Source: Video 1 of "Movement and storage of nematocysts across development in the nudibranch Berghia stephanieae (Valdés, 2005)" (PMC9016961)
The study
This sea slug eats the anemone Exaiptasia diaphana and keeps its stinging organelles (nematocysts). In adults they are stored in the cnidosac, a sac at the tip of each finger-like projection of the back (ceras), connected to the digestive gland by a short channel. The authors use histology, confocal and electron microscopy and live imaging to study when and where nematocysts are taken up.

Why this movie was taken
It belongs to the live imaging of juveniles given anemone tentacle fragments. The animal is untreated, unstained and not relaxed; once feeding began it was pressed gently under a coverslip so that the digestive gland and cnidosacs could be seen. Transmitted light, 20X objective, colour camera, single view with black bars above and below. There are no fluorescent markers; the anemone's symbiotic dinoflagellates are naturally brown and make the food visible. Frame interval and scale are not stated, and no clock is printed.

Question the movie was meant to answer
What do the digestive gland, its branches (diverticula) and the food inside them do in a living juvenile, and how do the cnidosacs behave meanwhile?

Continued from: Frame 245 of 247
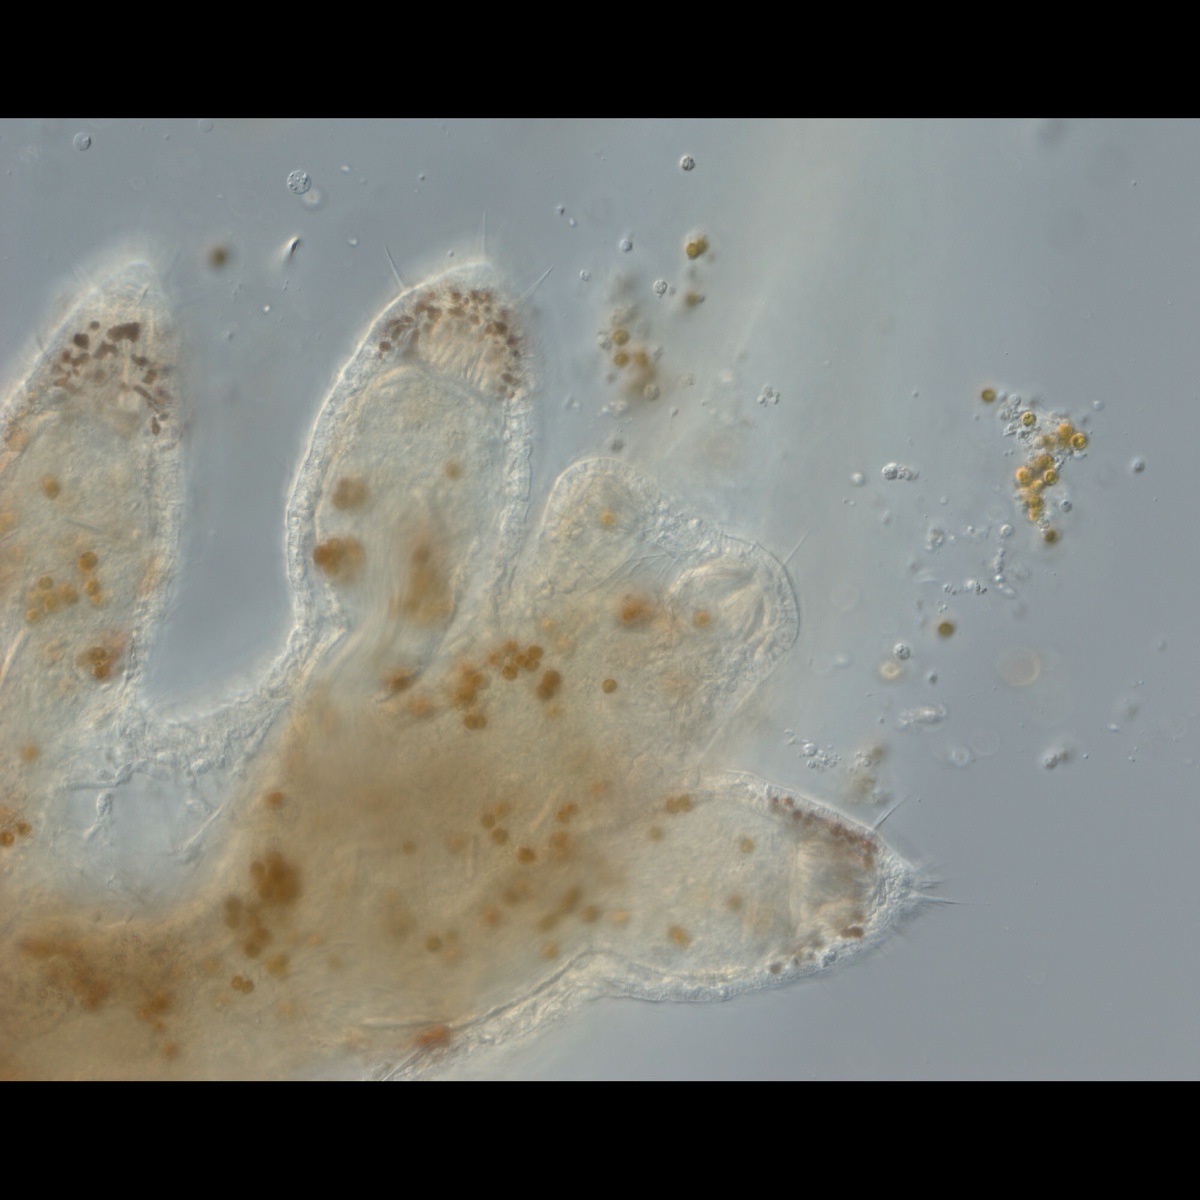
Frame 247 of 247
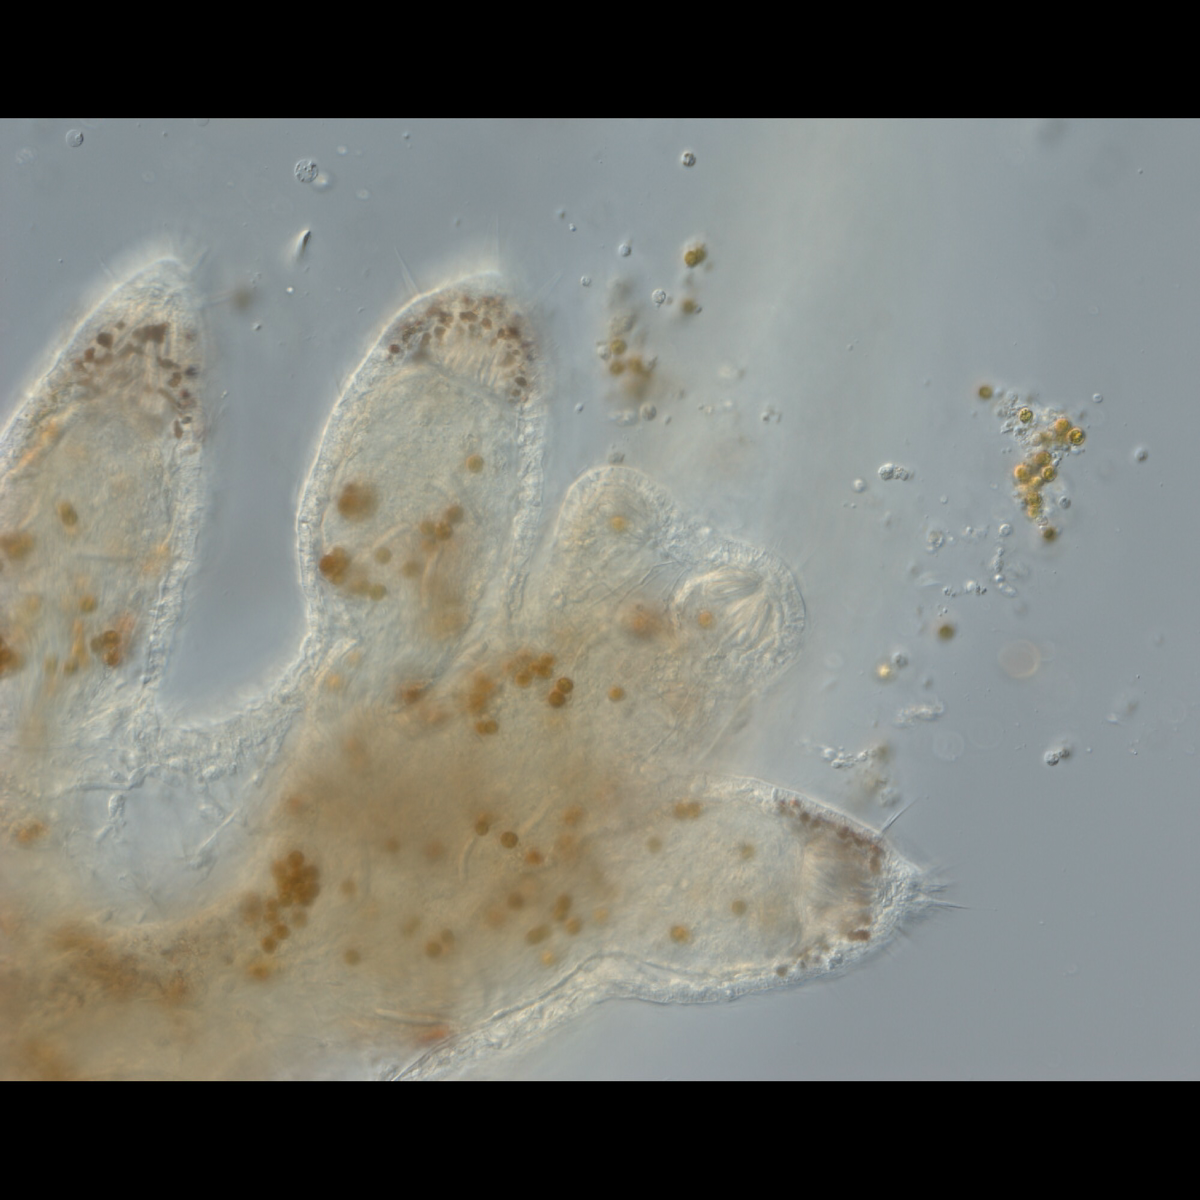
The neighbouring diverticulum finishes filling just as the edge one begins to drain, so even full branches switch direction independently. In the neighbour, the curved streaks at the neck fade in the next frame and several loose dinoflagellates now lie among its wall clumps, then hold their places. That favours the streaks being rapid inflow rather than wall folds. In the edge branch, the loose dinoflagellates slide toward the base and end smeared lengthwise, while the wall clump beside them stays sharp, so fluid is moving fast past a still wall. The branch remains distended, with a rod still in its lumen, so this is probably the start of an emptying stroke, though the ceras also leans inward.

The dinoflagellate stays inside the outline of the young cnidosac, first moving slightly deeper and then back, always behind the nematocyst bundle and nearly in the same focus. That fits a cell free in the sac's open base rather than one already engulfed. The single dinoflagellate in the smallest ceras also remains at the base of its tip sac. The outer central chamber stays broad and crowded. The larger cnidosacs stay packed. Across the movie, the gland brings food to the sacs and probably moves whole dinoflagellates into them, but uptake of a nematocyst is never resolved.

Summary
The juvenile's digestive gland works as a connected set of contractile chambers that pass food between the central gland and the cerata. Wall muscle probably provides the force, while clear body-cavity fluid lets the gut change width inside a nearly constant epidermis. No clock is shown, so times are frame numbers. The diverticula emptied and refilled repeatedly from the start (1-71), then refilled almost together (71-76). Several central contractions began beneath the small cerata and reached the inner gland some five to ten frames later (about 26-36, 45-52, 143-155, 195-202); one ran the other way (90-94). A long distended phase (about 107-139) ended with the outer chamber contracting and the cerata emptying in turn (139-148), followed by closely spaced strokes to the end. Loose dinoflagellates moved both down (129-139) and up (153-156) the neighbouring ceras's neck. Dinoflagellate clumps in the walls only spread and bunched. Single dinoflagellates apparently passed into a mature cnidosac and out again (28-66) and into a young one (244-247). The nematocyst bundles stayed in place. Compression, tilting, refocusing and overlap in depth limit these readings.

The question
The movie answers the question partly. It shows clearly that the gland and its diverticula fill and empty repeatedly, carrying loose food both ways (19-30, 129-157, 163-188). Diverticula press against the cnidosacs, and the branches are not locked together: at 182-183 the lowest is swollen while its neighbour is narrow. The cnidosacs neither pump in step nor visibly discharge. They are probably open to the gut, since whole dinoflagellates appear inside three of them, and a companion movie from the same study shows such cells moving into and out of a cnidosac. In sectioned *Berghia* the entrance could only be inferred (PMC6234619). Rods in the lumen, probably nematocysts, ride with the contents and come to rest just below a cnidosac (60-68, 197-205), but none is seen entering. The movie does not separate muscle from cilia as the driver.

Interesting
1. Dinoflagellates seem to visit cnidosacs and may leave: one stays in the lowest sac for nearly 40 frames and slips out as its diverticulum retracts (66-67). This suggests that the channel is not selective and that choosing nematocysts happens afterwards, when sac cells engulf them. Confidence is moderate, because depth overlap is possible. Test: optical sections through the channel in living juveniles fed labelled nematocysts and dinoflagellates.

2. Dinoflagellate clumps stay in the wall while loose cells stream past (43, 157, 247). Gut cells have probably engulfed them, for digestion or brief retention; in this species retention is known to be short (PMC8388370). Sticking to the surface is possible. Confidence is moderate. Test: electron microscopy and pulse-chase feeding, following chlorophyll fluorescence.

3. Contraction usually runs inward from the small cerata but can reverse, and branches switch direction independently (97, 183, 247). Each may have its own muscle control or a valve-like neck. I am fairly sure of the timing, unsure of the cause. Test: phalloidin and nerve staining, then volume tracking in uncompressed animals with muscle or ciliary blockers.

